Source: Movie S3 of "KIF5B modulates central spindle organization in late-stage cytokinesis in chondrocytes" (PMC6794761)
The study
The authors remove KIF5B, the heavy chain of the microtubule motor kinesin-1, from mouse growth plate chondrocytes, or knock it down with shRNA in the chondrogenic cell line ATDC5, and examine cell division.

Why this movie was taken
It is the control for a matching movie of a Kif5b-knockdown cell. According to the caption it shows an ATDC5 cell carrying the control shRNA (sh-ctl) and expressing GFP-tubulin (green), which labels microtubules. It is a single-panel, live spinning-disk confocal series in one colour. The caption says one frame per minute, but the printed clock runs from 0.00 to 146.00 over 74 frames, about 2 units per frame; the units are not printed and are probably minutes, so the true interval is unsure. No scale bar is visible in the frames supplied.

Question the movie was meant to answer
How are the microtubules of a control cell arranged during division, and how does their arrangement change over time?

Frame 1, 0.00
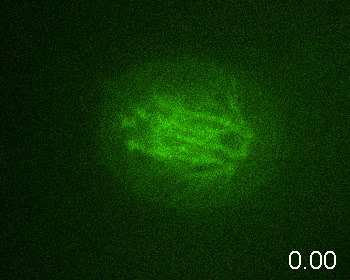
This is a chondrogenic ATDC5 cell building the machine that will separate its chromosomes. GFP-tubulin marks microtubules, polymers of α/β-tubulin that grow and shrink at their plus ends; unpolymerised tubulin adds the diffuse haze that roughly outlines the cell body. In a typical animal mitosis, microtubules from two centrosomes attach to kinetochores, overlap at the equator and reach the cortex as asters. After anaphase, the overlapping fibres become the central spindle and then the midbody, which guide cytokinesis. Kinesin-1, whose heavy chain is KIF5B, walks toward plus ends. This control cell keeps KIF5B, so it provides the baseline for the knockdown movie.

The cell appears to be in mitosis already, because its polymer is gathered into thick, roughly parallel bundles along one axis, surrounded by a broad, faintly fluorescent cytoplasm, instead of a network spread through the cell. The bundles draw together at one end, around a small tubulin-poor gap, but end as separate tips at the other, so the poles are not clearly focused in this plane. One faint fibre running outward from the converging end is probably astral. With no chromosome marker, I cannot tell prometaphase, metaphase or early anaphase apart; a tilted spindle could also look this broad.

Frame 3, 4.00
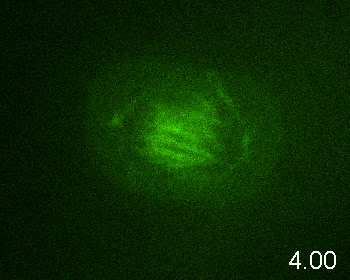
The cell now appears to be in anaphase, remodelling its spindle into a central spindle. By clock 2.00 the bundles no longer run nearly pole to pole: polymer has been lost next to both poles, while a compact set of parallel bundles persists at the equator and is still there at 4.00. Small tubulin foci mark the probable poles, and their spacing changes little, so loss of pole-proximal polymer explains the shorter array better than poles moving together.

The tubulin-poor zones between the bundles and the poles are probably where the separated chromosomes sit, with kinetochore fibres shortened or dismantled. Curved fibres skirting one zone are probably astral. In other animal cells, PRC1 crosslinks the surviving antiparallel overlaps and kinesins such as KIF4A limit their length; neither is labelled here. The gap near one pole at 0.00 now suggests anaphase was already under way. A focal shift could exaggerate the loss, and no furrow is visible yet.

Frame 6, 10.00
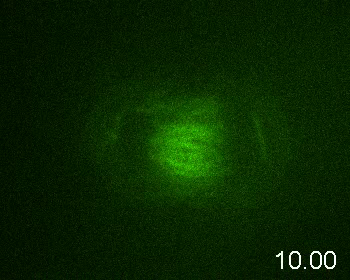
The cell holds its central spindle while the two halves appear to move slightly apart, consistent with a slow anaphase B. The equatorial bundles keep nearly the same length from clock 4.00 to 10.00, but the probable poles look modestly farther apart, and the tubulin-poor zones beside the bundles widen a little. The later pole positions are uncertain: one focus fades, and by 10.00 the other side shows only a thin curved fibre.

In other animal cells, antiparallel sliding by kinesins and dynein pulling on astral microtubules at the cortex both separate poles; this movie cannot apportion them. The persistent zones, now bordered on their outer sides by curved microtubules, fit chromosome masses or early daughter nuclei that exclude tubulin. The bundles are harder to tell apart by 10.00, perhaps because they are packing together, though defocus could do the same. The diffuse cytoplasm looks somewhat longer along the spindle axis, but no clear furrow has formed.

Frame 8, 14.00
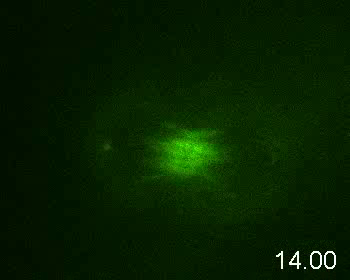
The central spindle is being compacted sideways, which fits either the start of cytokinesis or tighter microtubule bundling. The equatorial array is little changed at clock 12.00. By 14.00 it is about 40% narrower across the division axis, while its length along the axis is about the same and its separate bundles have largely merged into one bright core. Thin fibres at its flanks still extend toward the daughter halves.

In other animal cells, centralspindlin on these overlaps recruits ECT2, which activates RhoA at the equatorial cortex, and the resulting actomyosin ring presses the bundles together as it closes. That is probably beginning here, but the faint cytoplasmic outline has no clear waist yet, and crosslinking alone could also narrow the array.

The poles keep moving apart at the same time. A compact focus, probably a centrosome, lies farther out on one side, the fainter pole on the other side is also farther out, and their spacing grows by roughly 15% from 10.00 while the cell lengthens. Anaphase B therefore probably continues during compaction. The curved microtubules fade as the focus sharpens, so I would not read that fading as aster disassembly; a focal shift is enough.

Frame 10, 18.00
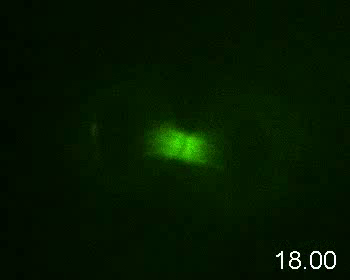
The cell is squeezing its central spindle into a tighter bundle as a cleavage furrow appears. The faint cytoplasmic tubulin that outlines the cell begins to dip inward beside the array at clock 16.00 and is notched by 18.00, which makes a closing contractile ring the likely cause of the squeezing, although the ring itself is unlabelled. The array narrows mostly between 14.00 and 16.00 and stays compact at 18.00, with little change in length. Its loose flanking fibres are largely gone, probably swept into the bundle or depolymerised.

By 18.00 a faint tubulin-poor line crosses the middle of the array, dividing it into two brighter halves. It probably marks the midzone, where the two half-spindles' plus ends meet and the midbody will form. Antibody masking cannot explain it, because the GFP is on the tubulin itself; little overlap or crowding by midzone proteins might. It is clear in only one frame.

The array also tilts, and both the probable centrosome on one side and the outline of the two cell halves turn in the same sense. The division axis is therefore probably turning as a unit, perhaps through uneven furrowing or cortical pulling. The dimmer cytoplasm could be bleaching or focus, so it does not show tubulin moving into polymer.

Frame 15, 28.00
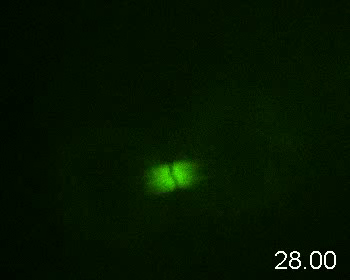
The cell is maturing its central spindle into an early midbody while its furrow deepens. Faint cytoplasm shows the waist sharpening into clefts beside the bundle by clock 22.00-24.00, with two rounded daughters around darker interiors, probably the re-forming nuclei. The tubulin-poor line seen at 18.00 persists in every frame to 28.00, turning with the array and becoming sharper, so it is a real midzone structure and not a one-frame flicker. In other animal cells, PRC1, centralspindlin and other proteins pack this overlap densely as it becomes the stem body; here they probably limit the GFP-tubulin in the gap.

The bundle shortens by roughly a fifth while its width falls by less than a tenth, so its pole-facing ends are probably depolymerising or being severed, although defocus could hide thin ends. Faint pole foci can still be made out at 20.00, about 40% farther apart than at 4.00, so spindle elongation went on into furrowing.

The array's tilt reverses between 20.00 and 26.00, and the line joining the two daughters turns the same way. The whole pair is therefore pivoting, not just the bundle within it. At 28.00 the gap is oblique, as if its halves were slightly offset, and the bundle and both daughters shift together, by joint movement or stage drift.

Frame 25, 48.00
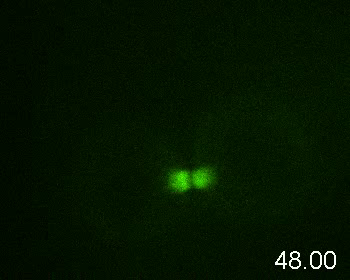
The cell is condensing its early midbody into two short, thick microtubule plugs on either side of a tubulin-poor centre. Between clock 28.00 and 48.00 the bundle narrows steadily by about a fifth, while its overall length changes by only a few percent. The central gap widens and the plug centres move apart by roughly a quarter. Tubulin signal in the bundle also falls while the background stays constant, so the plugs are probably losing outer microtubules; bleaching could dim them but would not narrow them. The daughters are now two round bodies separated by deep clefts, so the narrowing fits a bridge tightening after the furrow has largely ingressed, although its membrane is unlabelled.

The wider gap is probably the stem body, where proteins such as MKLP1 accumulate in other animal cells. It is not evidence of abscission, which in those cells usually cuts the bridge beside the midbody.

The bundle rocks, flattening at 34.00, steepening by 38.00 and swinging back by 48.00, while its oblique gap becomes nearly perpendicular. The apparent offset at 28.00 was therefore not permanent shear; the daughters are probably rocking a flexible bridge.

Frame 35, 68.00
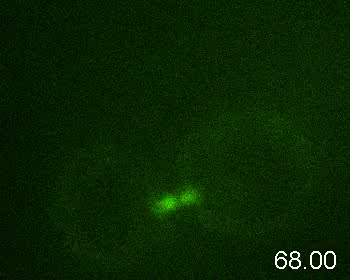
The midbody bridge between the daughters keeps thinning from clock 48.00 to 68.00, with no sign of abscission. The two microtubule plugs and their tubulin-poor centre persist, but the bundle narrows steadily by about another quarter, so the polymer loss or tighter packing inferred earlier continues. Defocus would broaden the bundle, and bleaching would dim it without narrowing it. In HeLa cells the GFP-tubulin bundle thins in the same way as the intercellular bridge matures, before the abscission site is assembled (PMC3909275). The bundle also looks about a tenth shorter at 64.00-66.00. It looks longer again at 68.00, but that frame is noisy with a raised background, so neither the longer bundle nor the blurred gap need mean renewed growth or overlap.

The bridge again tilts and shifts relative to the field, most clearly by 66.00-68.00, which fits uneven pulling by daughters as they move, though stage drift could add to the shift. Faint tubulin outlines both daughters around darker interiors, probably re-formed nuclei. A thin streak beside one plug at 64.00 follows that daughter's edge, so it may be microtubules there or just the rim of its cytoplasm. The brighter haze at 68.00 may only reflect image scaling, so it does not show that the plugs are releasing tubulin.

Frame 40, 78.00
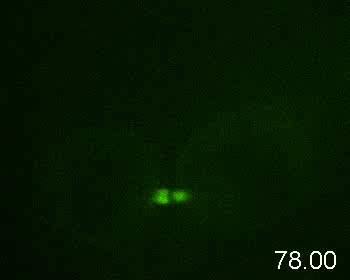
The daughter cells keep their midbody bridge through clock 78.00, with both microtubule plugs and the tubulin-poor centre intact and no visible abscission, and the bridge continues to thin. Its width is down by roughly a sixth from 68.00, although the image is sharp again, so this is not blur and probably means further loss or packing of outer microtubules. The centre is crisp by 72.00, which supports focus as the reason it blurred at 68.00: the stem body probably persisted, with no new overlap filling it. The haze drops abruptly at 72.00, even outside the cells, so the earlier brightening was probably image scaling and not tubulin released from the plugs.

The bridge looks a little longer at 76.00 than at 74.00 or 78.00, and the plugs alternate in brightness, which out-of-plane tilting or focus explains better than rapid loss and regrowth. Even so, it is shorter overall than at 48.00, so its outer ends are probably being trimmed slowly. The bridge also swings through roughly 15 degrees, much of it between 76.00 and 78.00, as if it were still flexible and pulled unevenly by the daughters. The faint daughter outlines are too dim to show whether interphase microtubules are re-forming.

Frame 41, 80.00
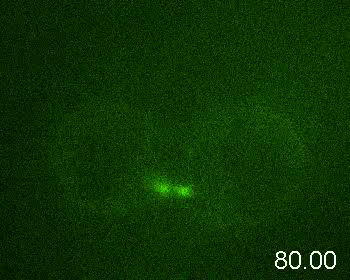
The daughter cells are still linked at the midbody at clock 80.00, with no visible abscission, but they have moved relative to each other. One daughter has slid past the other by about a quarter of its diameter since 78.00, and the bridge has tilted by roughly 13 degrees in the same sense. This directly supports unequal movement of the daughters as the cause of the bridge's swings. The midbody now lies near one edge of the contact between them.

Both microtubule plugs persist and look slightly farther apart, by less than a fifth, which tipping through the focal plane could produce without stretching the stem body. The tubulin-poor centre is less distinct, but the whole image is noisier and its background brighter even outside the cells, so this does not show microtubules filling the gap or plugs releasing tubulin.

A faint tail extends outward from one plug into its daughter. It is probably dim bridge polymer brought into view by focus or display scaling; new growth in one interval is possible but unproven. Both daughters are clearly outlined around darker interiors, probably nuclei, but no interphase array can be resolved.

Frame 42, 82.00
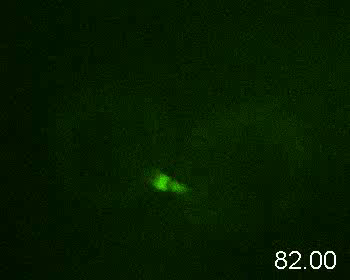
The daughter cells stay connected by the midbody bridge at clock 82.00, but its two microtubule plugs now look unequal: one is broad and bright, while the other is dimmer and tapers into its daughter. In other animal cells, abscission often begins with microtubule loss on one side of the midbody, so this asymmetry is worth following. It is not yet evidence of severing, because the dim plug is still continuous with the bridge and the plugs already traded brightness between 74.00 and 78.00.

The plug centres also look somewhat closer together and the tubulin-poor centre is only a faint notch, which fits the bridge tipping out of the focal plane better than the stem body collapsing within one interval. The bridge tilts by roughly another 10 degrees and shifts slightly, probably through continued uneven pulling by the daughters, with drift possible. The tail seen at 80.00 has largely faded along with the background haze, so it gives no support for new microtubule growth.

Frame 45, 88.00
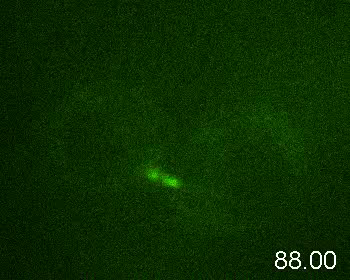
The daughter cells keep an intact midbody bridge through clock 88.00, and the one-sided weakening suspected at 82.00 does not develop. The dim, tapering plug regains brightness by 84.00, its partner is broader and brighter again at 86.00, and the recovered plug is slightly the brighter of the two by 88.00. Microtubule loss leading to abscission should progress on one side, so this back-and-forth fits the bridge tipping through the focal plane better, and the asymmetry at 82.00 was probably not an early step in severing.

The tubulin-poor centre is distinct again from 84.00, so the stem body has persisted, and the plug spacing only fluctuates. The bridge flattens by about 10 degrees at 84.00 and then steepens again by 88.00, consistent with daughters still rocking a flexible tether. Both plugs look slimmer at 88.00, but their widths have varied between frames, so lasting microtubule loss is unproven. The faint daughter outlines still resolve no interphase array.

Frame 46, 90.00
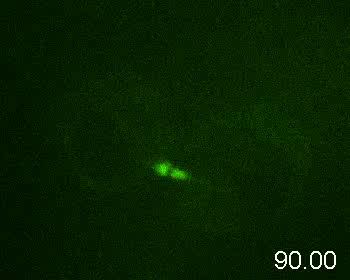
The daughter cells are still joined by the midbody bridge at clock 90.00, with both microtubule plugs and the tubulin-poor centre intact and no visible abscission. The plug that was slightly dimmer at 88.00 is now the brighter one. This further exchange fits tipping or focus better than one-sided microtubule loss. Neither plug has regained real width: both stay about as slim as at 88.00, so the thinning of the bridge seems to be lasting even though the brightness exchanges are not. The plugs look closer together, but within their earlier fluctuation, so the stem body has probably not shortened.

The bridge shifts by roughly half the plug spacing while its tilt barely changes. Unlike the earlier rocking, this is nearly pure translation, which fits stage drift or both daughters moving together better than unequal pulling that swings the tether. The daughter outlines are too faint to decide between these. Their dimming accompanies a darker background across the whole field, so it does not show loss of cytoplasmic tubulin.

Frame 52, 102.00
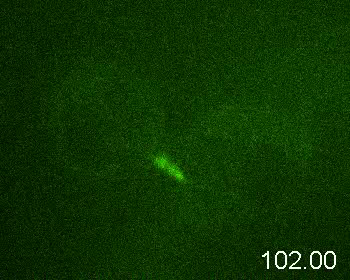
The daughter cells stay tethered by the midbody bridge through clock 102.00, with no visible abscission, while the bridge turns nearly in place. It steepens by about 20 degrees, gradually from 94.00 and fastest between 98.00 and 100.00, yet its centre barely moves. That cannot be stage drift alone; the daughters are probably swinging a flexible tether by pulling or repositioning unequally. In HeLa cells the bridge's microtubule bundle also swings from side to side late in bridge maturation (PMC3909275).

One plug becomes smaller, dimmer and more tapered at 96.00 and 98.00, then partly recovers by 100.00, so one-sided microtubule loss again fails to progress, and tipping through the focal plane remains likelier. The bridge's overall thinning has nearly stopped, with its width almost constant in this interval. The tubulin-poor centre is barely visible at 102.00, but that frame is noisy with a raised background; the centre was clear at 100.00, so the stem body has probably persisted.

At 100.00 a faint fibre about as long as the bridge runs from the broader plug into its daughter, probably microtubules linking the midbody to that cell. A darker cleft separates the hazy daughters beside the bridge, consistent with a deeply ingressed furrow, but no full interphase array is resolved.

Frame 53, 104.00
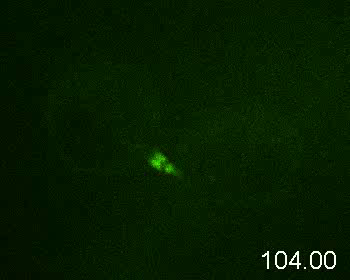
The daughter cells remain linked at the midbody at clock 104.00, with no visible abscission, but their two microtubule plugs are again unequal. One is broad, bright and slightly lobed, while the other is small and tapers into a faint tail in its daughter. A narrow tubulin-poor notch separates them, so the stem body was probably still present when its centre was hard to see at 102.00. A short faint fibre also leaves the broad plug toward its own daughter, which suggests that the midbody keeps some microtubules on both sides.

The plug centres look closer by about a third, and the broad plug widens slightly within a single interval. Tipping through the focal plane probably explains both better than rapid polymer growth or a collapsing stem body. One-sided microtubule loss before abscission remains possible, but similar asymmetries at 82.00 and 96.00–98.00 reversed.

The bridge shifts slightly with little change in tilt, so the turning seen up to 102.00 has paused; drift or joint movement of the daughters could explain the shift. The haze falls across the whole field, so it gives no measure of cytoplasmic tubulin.

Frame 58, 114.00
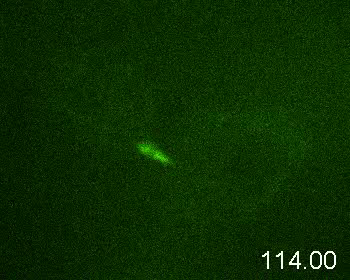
The midbody between the daughters persists through clock 114.00, although the inequality of its two microtubule plugs lasts longer than before. From 104.00 to 112.00 one plug stays broad and rounded while its partner stays small and tapers into its daughter. This persistence makes a real difference in microtubule content somewhat more plausible than after the earlier, briefer episodes. Yet the smaller plug does not steadily shrink: it looks longer at 106.00, shorter at 108.00–110.00 and slightly longer again by 112.00, so progressive one-sided loss before severing is not shown; a steadily tilted bridge would also fit.

At 114.00 the broad plug abruptly slims and the two look more alike, but the image is noisy with a raised background, as at 102.00, so focus or scaling is likelier than sudden depolymerisation. The tubulin-poor centre, distinct at 108.00–112.00, is only a faint notch now; the stem body has probably persisted.

Microtubules beyond the plugs are barely detectable, and plugs can outlast a cut beside the midbody. In HeLa cells microtubules are cut about 90 min after furrowing and the membrane later (PMC10908825), so the plugs show no abscission but cannot prove that the bridge is uncut. One daughter's round outline also becomes indistinct from 106.00, through spreading or loss of focus. The bridge moves mainly between 108.00 and 112.00 with little turning, through drift or movement of the daughters.

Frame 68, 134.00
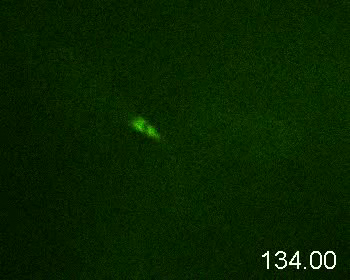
The midbody persists through clock 134.00, with no visible abscission. By 118.00 one plug is broad again and the tubulin-poor centre is distinct, so the slimming at 114.00 was not lasting depolymerisation. The centre stays recognisable and the plug spacing nearly constant, consistent with a stable stem body.

The smaller plug still tapers, but it is the brighter one from 122.00 to 128.00 before its partner regains the lead at 130.00. That exchange weakens the case for one-sided microtubule loss and again favours tipping through the focal plane. The midbody looks roughly a tenth to a seventh shorter in all three frames from 130.00 to 134.00, while the plug spacing is unchanged, so its outer ends are probably being trimmed, although a steady tilt could foreshorten it. The broad plug also looks patchy then, perhaps from uneven bundle packing or noise. A faint tail beyond the smaller plug at 130.00–132.00 may be dim bridge polymer.

The daughters have lost their clear round outlines, perhaps because they are flattening or lie out of focus, so a link to either cell can no longer be judged from the haze. The midbody moves in two steps, before 118.00 and between 124.00 and 130.00, with only modest turning, so drift or joint movement of the daughters is likelier than strong unequal pulling.

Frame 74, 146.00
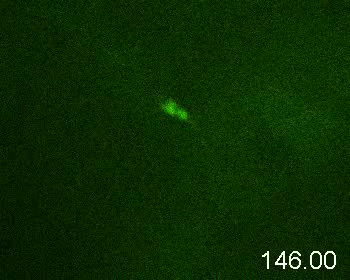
The midbody is still present when the movie ends at clock 146.00, with no visible abscission. The broad microtubule plug dims at 138.00 and is much fainter than its partner at 140.00, then is bright again by 142.00. Severing-related microtubule loss should not reverse this way, so tipping or defocus remains likelier. The tubulin-poor centre is clear from 136.00 to 140.00 and only a notch by 146.00, but plug spacing shows no lasting change before the centre blurs, so the stem body has probably persisted. The faint tail beyond the smaller plug may be dim bridge polymer.

The midbody flattens by about 10 degrees up to 138.00 and tilts back by 142.00, consistent with a flexible tether. It then shifts by more than its own length by 144.00 with little turning, and the hazy daughters shift with it by nearly the same amount, so this is stage drift or movement of the whole pair and not pulling between the daughters.

Overall, this control cell turns its anaphase array into a long-lived midbody that thinned and shortened as it aged. Without a membrane marker, and with no microtubules clearly traceable from the plugs into both daughters, whether the bridge is still uncut remains unknown.

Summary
This ATDC5 cell remodels one set of microtubules from a chromosome-separating spindle into the bridge linking its daughters. At clock 0.00 long bundles run along the division axis, probably in early anaphase. By 2.00–4.00 polymer near the poles is lost while equatorial bundles persist as a central spindle, and the probable poles then move apart by about 40% up to 20.00 as the cell lengthens. Between 12.00 and 18.00 the central spindle narrows sideways, a furrow appears in the faint cytoplasmic outline from 16.00, and a tubulin-poor line crosses the array's middle. Two rounded daughters with deep clefts are clear by 24.00. In other animal cells, PRC1, centralspindlin and other proteins pack this overlap into the stem body. By 48.00 the bundle has become two microtubule plugs flanking a widened gap, the expected form of a midbody. The midbody lasts to 146.00 but keeps maturing: from about 20.00 its width falls by roughly 60%, mostly by 90.00, and its length by about half by the end. It also rocks with the daughters. No abscission is visible. Chromosomes, membrane and KIF5B are unlabelled, so stage, ring closure and motor action are inferred.

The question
The movie answers this partly. It clearly shows the sequence from anaphase onward: pole-to-pole bundles (0.00), an equatorial central spindle (4.00–10.00), a compact array split by a tubulin-poor midzone (12.00–18.00), and a two-plug midbody (48.00–146.00) that thins steadily until about 90.00 and shortens. Thus the control cell's microtubules stay aligned along one axis and condense toward the midzone. It does not show spindle assembly or a definite metaphase. Asters and centrosomes are seen only until about 20.00, interphase arrays are not resolved, and abscission is not seen. The plugs alone cannot prove that the bridge stays uncut. One control cell cannot show how variable this is, nor what KIF5B contributes without the knockdown movie and more cells.

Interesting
1. The midbody persists to the end, about 100 clock units after two plugs form, while thinning and shortening. HeLa bridges also thin as they mature (PMC3909275). There, microtubules are cut about 90 min after furrowing and the membrane later (PMC10908825), so late abscission would not be unusual. Thinning is fairly certain, its cause unknown. Longer, low-light imaging with CHMP4B and a membrane marker would time severing.

2. The bridge swings, steepening by about 20 degrees between 94.00 and 102.00 while its centre barely moves; at 78.00–80.00 it turned as one daughter slid past the other. Daughters may pull unequally as they reposition. Turning is fairly certain, tension a guess. A membrane marker with fixed reference beads, then laser-cutting the bridge to measure recoil, would separate daughter forces from drift.

3. The plugs repeatedly differ, longest from 104.00 to 112.00, then exchange brightness again by 122.00–130.00. Tipping through focus is likeliest; unequal microtubule turnover is possible, with low confidence. Three-dimensional imaging with a stem-body marker such as MKLP1, plus photobleaching each plug, would decide.

